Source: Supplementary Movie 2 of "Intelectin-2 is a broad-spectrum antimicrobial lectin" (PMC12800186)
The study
Intelectins are carbohydrate-binding proteins (lectins) secreted at mucosal surfaces such as gut and lung. The authors make recombinant mouse intelectin-2 (mItln2) and human intelectin-2, and test which sugars, mucins and microbes they interact with and what follows.

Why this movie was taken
It follows live Lactobacillus reuteri (strain DSM 20016 in the methods), a gram-positive bacterium, in calcium-containing buffer with 5 µM StrepII-tagged mItln2. Supplementary Movie 1 is the matching control without lectin. Single panel, overlay: brightfield (grey) shows the cells; green is SYTO BC, a nucleic acid stain; red is the fluorescent anti-Strep antibody (StrepMAB Classic-649) that labels the tagged mItln2. Cells lie in a lysine-coated well, imaged with a 40x water objective. Stated timing is one image every 10 min over 6 h, but the file has 24 frames and no clock, so the exact time of each frame is uncertain. Scale bar 20 µm.

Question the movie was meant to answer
What, if anything, happens over time to the bacteria and to the three signals when mItln2 is present?

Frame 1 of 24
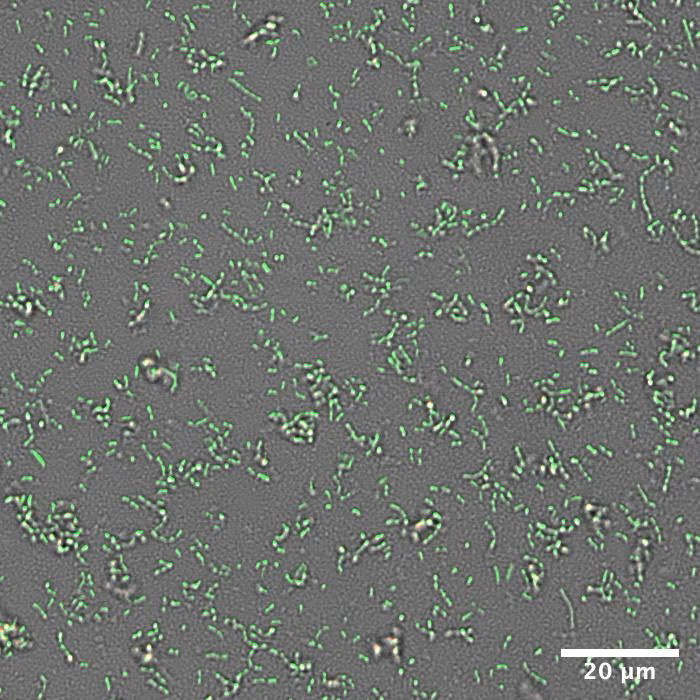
The system is a layer of *Lactobacillus reuteri*, a gram-positive gut rod, meeting a lectin of the kind mucosal epithelia secrete. Each cell is enclosed by a thick peptidoglycan wall bearing teichoic acids and other glycans, over the membrane that holds in its contents. Intelectins in general use a bound calcium ion to grip sugars through exposed hydroxyl pairs, so this buffer should permit binding. Human intelectin-1 is a disulfide-linked trimer, whereas mouse Itln1 lacks the cysteines for that link yet may still form larger oligomers (PMC8324875, PMC9441953). If mItln2 is multivalent too, it could bridge neighbouring cells. The experiment asks whether mItln2 binds these bacteria, clumps them, or harms them.

At the start, nearly all the rods carry compact SYTO BC signal, so their nucleic acid is still inside. This dye also enters intact cells, so the stain alone does not prove they are alive. The bacteria lie as single rods, short end-to-end chains probably left from division, and loose clusters. Anti-Strep signal is faint and limited to a few clumps, so little mItln2 is detectable on most cells. Binding may have only begun, or the antibody may lag behind it. The existing clusters cannot yet be credited to the lectin, since settling and incomplete separation could also produce them. Loss of SYTO BC from rods that gain mItln2 would suggest damage.

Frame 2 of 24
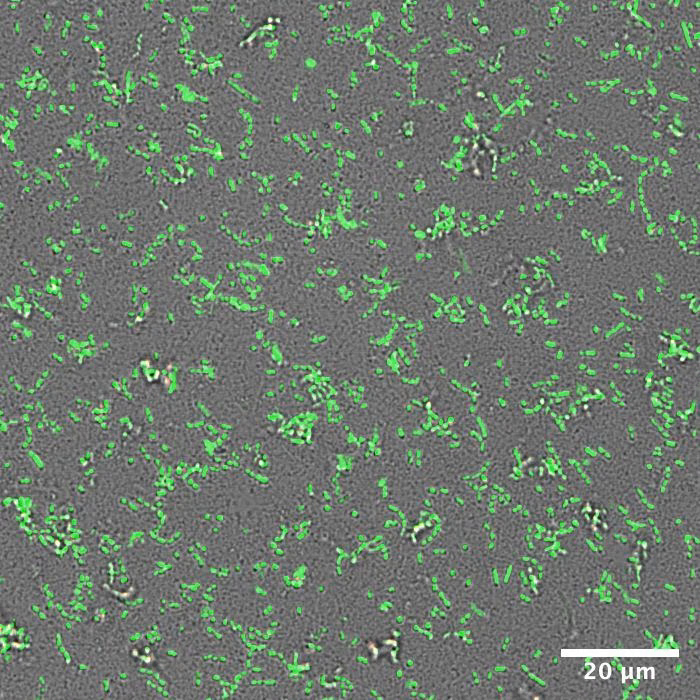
The bacteria have probably not changed as much as their stain suggests: SYTO BC signal in the same rods rises about two and a half times, while mItln2 detection has barely advanced. Nearly every rod brightens and widens, with or without visible anti-Strep label, and the bright cell centres seen in brightfield vanish at the same moment, so a shift of focus is the simplest reading. Dye still crossing envelopes and binding DNA and RNA could add to it. Greater membrane permeability could also speed dye entry, so a rise in this stain does not rule out early damage. The wider rods are not good evidence of swelling or growth.

In a few places, SYTO BC signal spreads into patches that blur the outlines of neighbouring rods. This could be nucleic acid escaping from broken cells, or simply bright cells overlapping out of focus.

Most chains, pairs and clusters keep their arrangement, so no new clumping is evident. The lysine-coated surface probably pins cells and would hide bridging by lectin. Anti-Strep signal stays confined to a few existing clumps.

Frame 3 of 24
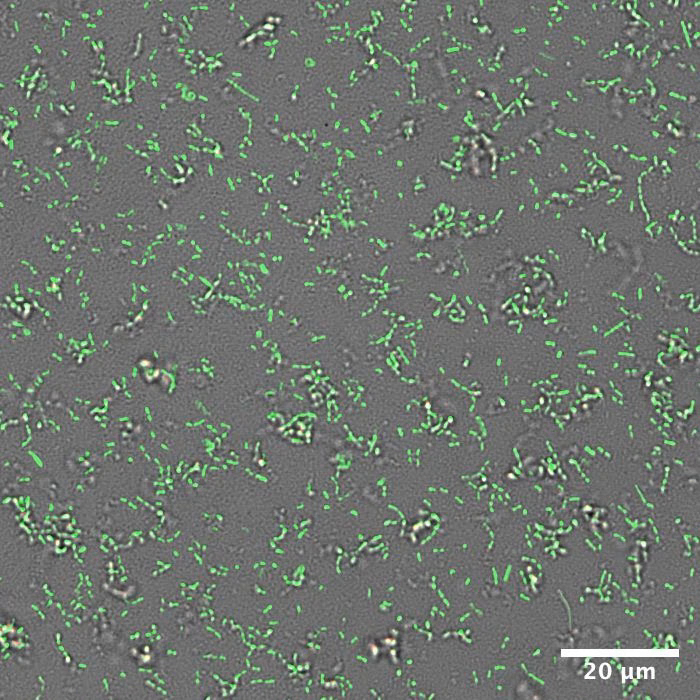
The bacteria keep most of their nucleic acid inside compact rods, with no sign of widespread lysis. SYTO BC signal has narrowed and dropped since the last frame, though it stays above its starting level, and it did so across the field, in rods with and without visible anti-Strep label. A lectin effect would more likely follow the label, so a focus change remains the simpler reading. Most of the blurred patches now resolve into separate rods, which argues against spilled nucleic acid.

Around several clusters, pale bodies with little or no SYTO BC are now easier to see, and some gaps hold faint curved strings about as wide as a chain of rods. These could be bacteria or whole chains hanging above the focal plane and sinking, cells that have lost their contents, or debris; they need to persist before they count as damage.

mItln2 detection stays limited to the same few clumps, and chains and clusters hold their places, so neither spreading lectin binding nor new clumping is evident.

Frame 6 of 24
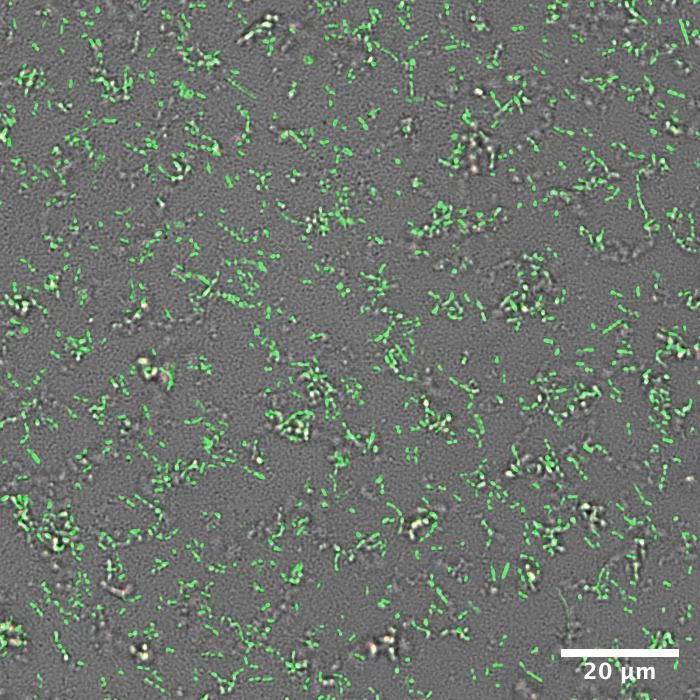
The bacteria still retain their nucleic acid, while weakly stained material gathers around them, most likely by settling from the fluid above. Individual rods, chains and even small groups of four can be followed in place with compact SYTO BC signal, so there is no wave of lysis. The pale bodies noted earlier persist and become more numerous over successive frames, so focus alone is a weaker explanation. Many appear in gaps that held no stained rod, which argues against local cells emptying. One string of them sharpens beside a long chain, where only a blurred streak lay before, as if it had sunk onto the surface.

Some of this material has a faint anti-Strep tint, so it may include mItln2 aggregates or lectin-coated debris or cells that stain poorly; the movie cannot yet separate these. On the attached rods, mItln2 detection has hardly spread, and they are not drawing together into new clumps, though the coating may hold them apart.

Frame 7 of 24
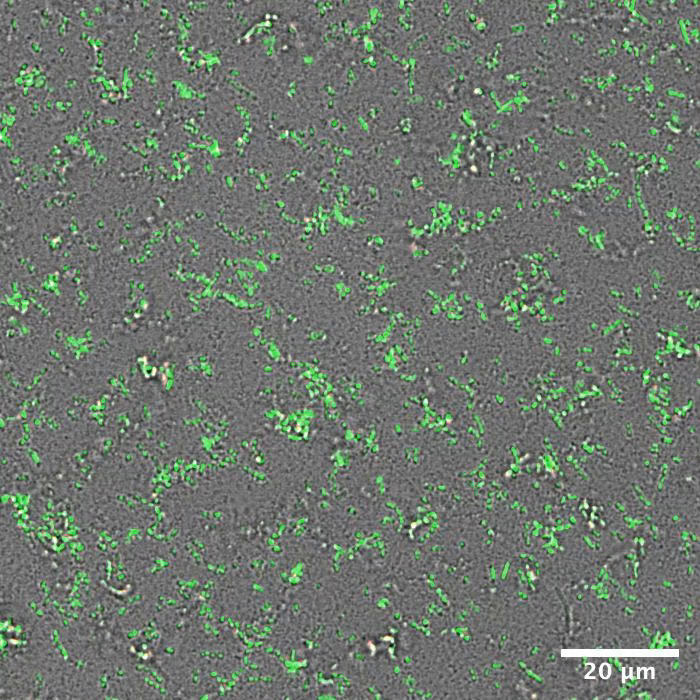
The bacteria remain attached and most still hold nucleic acid, but their staining has become less even. Crowded groups brighten in SYTO BC by about a third and blend together, while isolated rods change little on average and look more speckled; roughly one isolated rod in eight dims by more than 30%. This could be the first nucleic acid loss from a minority of cells, with tightly packed ones lagging. However, the brightfield texture and cell edges changed across the whole field at the same time, so a focus shift could explain much of it. Only rods that stay dim in later frames would support leakage.

The clusters look more compact, yet their members mostly occupy the same places, so this is not convincing lectin-driven clumping.

Much of the pale material, including the string beside the long chain, has lost contrast in the same step, so it has probably left focus rather than drifted off. mItln2 remains strongest on the same clumps, with only a few faint new anti-Strep specks that do not clearly match the dimmed rods.

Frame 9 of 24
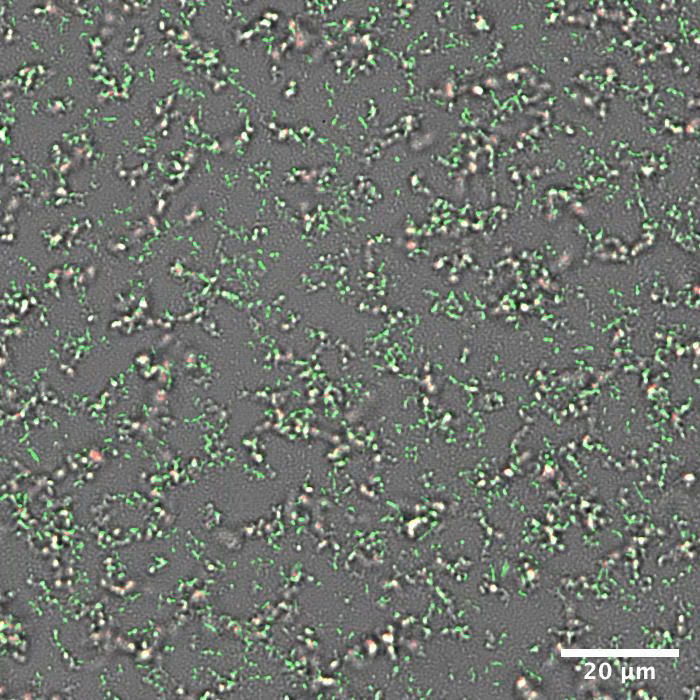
A second population of bodies, many bearing mItln2, now sits among and probably above the attached bacteria, the best hint so far that the lectin is gathering cells into aggregates. Rounded bodies line the clusters, and strings of them link groups across gaps that were open at the start. Some strings lie where faint chain-like outlines hung in earlier frames, so whole bacterial chains have probably sunk onto the layer. Many bodies look pale because a bright cell with overlapping SYTO BC and anti-Strep signals appears whitish; in the companion movie of the same field without brightfield, about 70% of the labelled bodies carry SYTO BC. Most are therefore probably lectin-bearing bacteria that still hold nucleic acid, not empty cells.

One labelled body in a gap was faint a frame earlier and is now strong, so at least some mItln2-bearing material is newly arriving or gaining label. The jump came in a single frame with a field-wide change in brightfield texture, so refocusing to a different plane probably exposed much of it at once.

Attached rods stay in their old places, but their SYTO BC signal drops by about 40% in that same step. The refocus can explain this, so it neither supports nor excludes leakage.

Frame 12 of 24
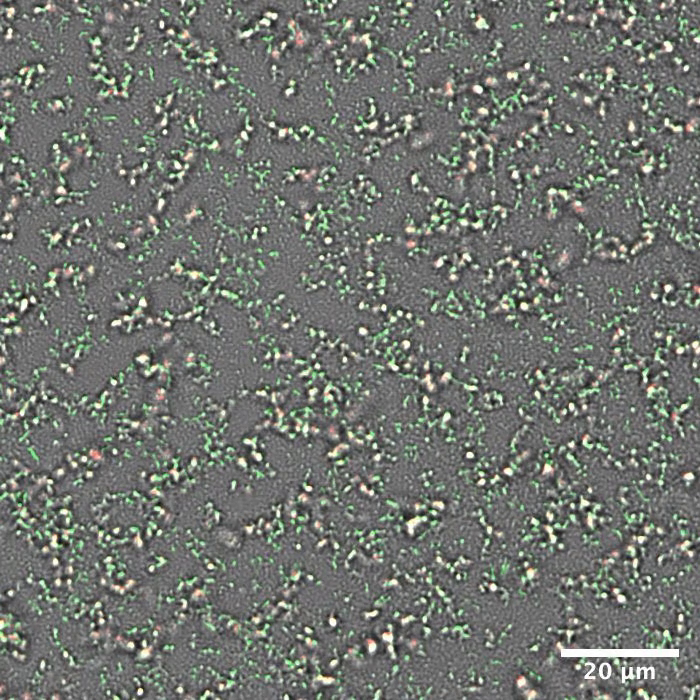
The attached bacteria keep their positions while more bodies collect beside them, so material is still settling or being captured from the fluid. Bright bodies increase by about a third over these three steps, and two stained bodies appear in an otherwise empty gap, a clear case of landing. The earlier ones, including those with anti-Strep signal, have stayed put, and further bodies gain label. If multivalent mItln2 bridges them to attached cells, they would be held this way, but simple sticking to the coated well would look the same.

Many of the original rods now show shorter, weaker SYTO BC signal: it falls by about a fifth on average, and the share of rods too dim to detect rises from about 2% to 10%. Most of the change came in one step with coarser background grain, even in empty gaps, so focus competes with nucleic acid loss. The dimmer rods do not visibly gain anti-Strep label, and none visibly bursts, so lectin-driven killing is not shown, though leakage is possible.

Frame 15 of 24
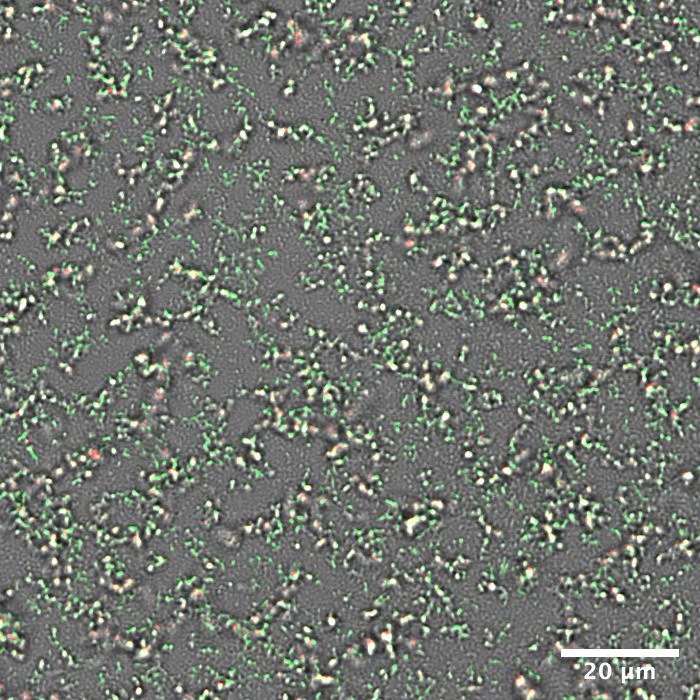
The system has nearly come to rest: most attached bacteria keep their nucleic acid and the lectin-tagged bodies stay where they were. SYTO BC signal in the rods dips slightly, then partly returns in the same cells as the background grain softens. Nucleic acid lost through a broken envelope would not be expected to return, so this latest flicker is mostly focus. It does not explain everything, because the rods remain about 40% below their level of frame 6 and some 6 to 8% still fall below detection. Lasting leakage from some cells and a lasting change of focal plane both fit.

The labelled bodies hold their places beside the clusters with only a few new arrivals, so settling or capture has slowed. Whether mItln2 bridges or the lysine coating holds them is still unresolved. Anti-Strep label has not spread to neighbouring original rods. Either these cells offer few accessible lectin ligands, or their bound mItln2 is too sparse to detect.

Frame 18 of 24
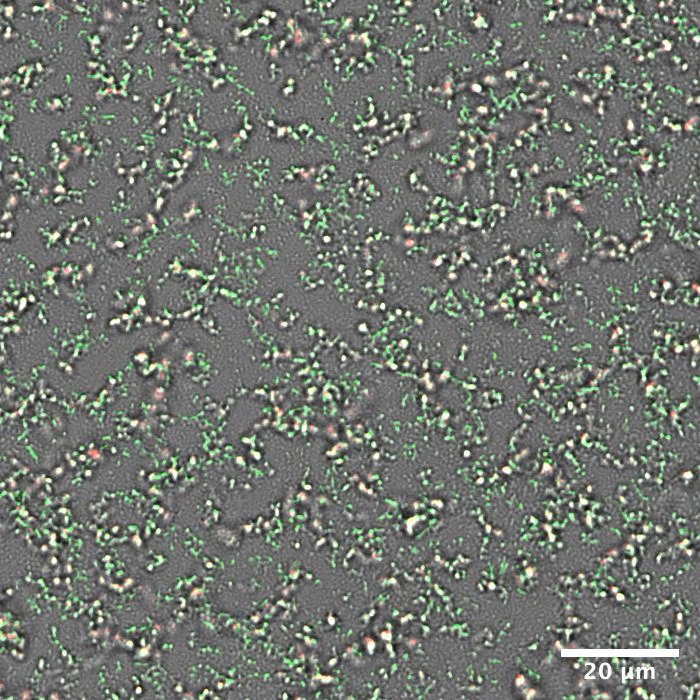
The system holds a plateau: over these three steps, roughly 30 to 45 minutes if the stated timing is right, neither the bacteria nor the lectin label progresses visibly. Rods, chains and open rings of cells keep their places, with SYTO BC signal varying only as much as it flickers between neighbouring frames. No cell empties or bursts, so continued exposure to mItln2 causes no obvious delayed lysis here, though this dye cannot exclude membrane damage or death that leaves nucleic acid inside.

No rod clearly elongates or divides either. The buffer probably offers too little nutrient for growth, so this stillness cannot by itself be read as inhibition by the lectin.

The same bodies keep their anti-Strep signal without clear spread to neighbours. Visible mItln2 is therefore stably retained, by lasting multivalent binding or as trapped aggregates. A steady signal could also hide molecules exchanging on and off, and immobile cells cannot report new bridging.

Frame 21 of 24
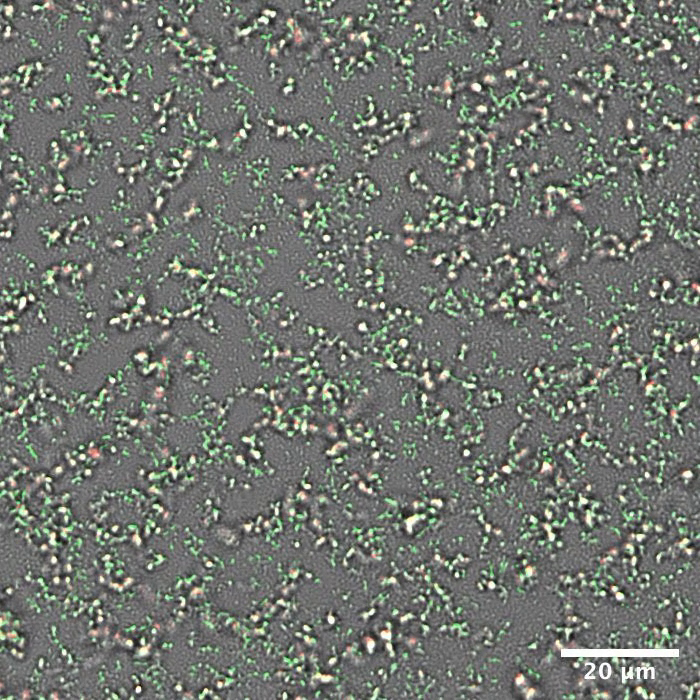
The bacteria and the lectin-bearing bodies remain at a plateau, with no further step of binding, clumping or lysis visible. The same chains, rings and isolated rods keep compact SYTO BC signal in the same places, and the strongest anti-Strep spots stay on the same bodies. Small brightness differences come and go across the field, so they do not indicate new nucleic acid loss, but the original rods do not regain their level of frame 6 either.

The labelled bodies keep their overlapping SYTO BC signal; in the companion movie of the same field about three-quarters of them carry it. These probably lectin-coated bacteria have therefore kept nucleic acid despite prolonged coating, which fits binding without gross lysis. Whether they are viable is not something SYTO BC can tell us.

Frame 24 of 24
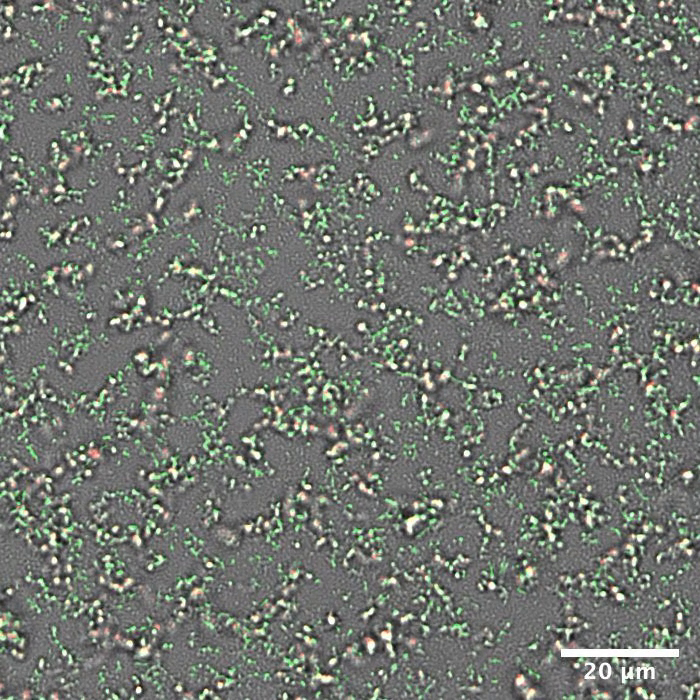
The system ends on its plateau: most *L. reuteri* keep nucleic acid and mItln2 stays where it had gathered. Chains, rings and single rods hold their places with compact SYTO BC signal, and the strongest anti-Strep spots remain on the same bodies. One small labelled spot beside a cluster disappears early in this interval and does not return, so it may have detached or lost label.

Over the whole movie, lectin-bearing bodies, most of them probably bacteria, accumulated mostly in the first half and then persisted, without a visible wave of lysis. This is compatible with mItln2 coating or bridging some cells through their surface glycans. The original rods end about a third dimmer in SYTO BC than at frame 6, against about a tenth in the lectin-free control, and about 6% are no longer detectable, against none there. That leaves room for lectin-driven leakage, but the fall came in steps with focus changes and the final level is close to that of frame 1. SYTO BC also stains dead cells that retain nucleic acid, so survival is not shown. Original cells stay pinned; what looks like clumping is mainly material added from above.

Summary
*Lactobacillus reuteri* encloses its membrane in a thick, glycan-bearing wall that a secreted lectin can reach. Intelectins generally grip sugars through bound calcium, and multivalent forms could bridge cells. At the start, the attached rods, chains and loose clusters hold compact SYTO BC signal, and anti-Strep signal marks only a few clumps. By frame 6 (about 50 min at 10-min intervals, or 80 min if 24 frames span 6 h), pale bodies and faint chains gather around them. By frame 9 (80 min or about 2 h), many more line the clusters and cross former gaps, many clearly mItln2-labelled. Settling or capture probably brought them, although refocusing exaggerated the jump. Bright bodies rise by another third by frame 12, arrivals slow by frame 15, and frames 18 to 24 (from about 2 h 50 min or 4 h 25 min) show a plateau. The original rods mostly stay in place, dimmer than in frame 6, and no cell visibly bursts.

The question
The movie answers it partly. mItln2 signal rises from a few clumps to many bodies by frame 9, keeps rising to about frame 12, and persists. In Supplementary Movie 3, which includes the same field without brightfield, about three-quarters of labelled bodies also carry SYTO BC, so most are probably lectin-bearing bacteria. The lectin-free control shows no comparable arrivals in gaps and no rise in anti-Strep signal, so lectin-driven aggregation is the likely reading, although attached cells do not draw together. Between frames 6 and 24, SYTO BC in the original rods falls by about a third, against about a tenth in the control, and about 6% drop below detection, against none. This fits partial leakage, and Supplementary Movie 3 is described as showing a SYTO BC decrease after mItln2. However, the fall came mainly in two steps with focus changes and ends near the level of frame 1, so this movie alone does not prove it. There is no mass lysis. Viability is not answered, because this dye also stains dead cells that retain nucleic acid.

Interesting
Anti-Strep signal favours newcomers: in the same field, over 40% of stained cells at new positions are labelled late, against about 20% at old positions. mItln2 may have aggregated suspended cells that then settled, or the coating may hide ligands on attached cells. The treated field also starts far sparser than the control, which could reflect clumping before attachment or just a different field. I am fairly sure of the pattern, but not its cause. Z-stacks, and adding lectin before or after attachment, would test this.

Labelling is patchy even among neighbours. Cells may differ in wall glycans or damage, or mItln2 may be self-aggregating. I am fairly sure of the patchiness, but focus and antibody access could contribute. Single-cell lectin intensity with a membrane-integrity dye, plus calcium chelation, competing sugar and bacteria-free controls, would separate these.

Strings of bodies cross former gaps by frame 9 and persist; some lie where chain-like outlines hung earlier, so they are probably settled bacterial chains. They might form an open, lectin-bridged network that could hold bacteria in mucus, but chance settling remains possible, so my confidence is low. Uncoated wells, gentle flow and adding competing sugar after assembly would show whether sugar binding holds it together.

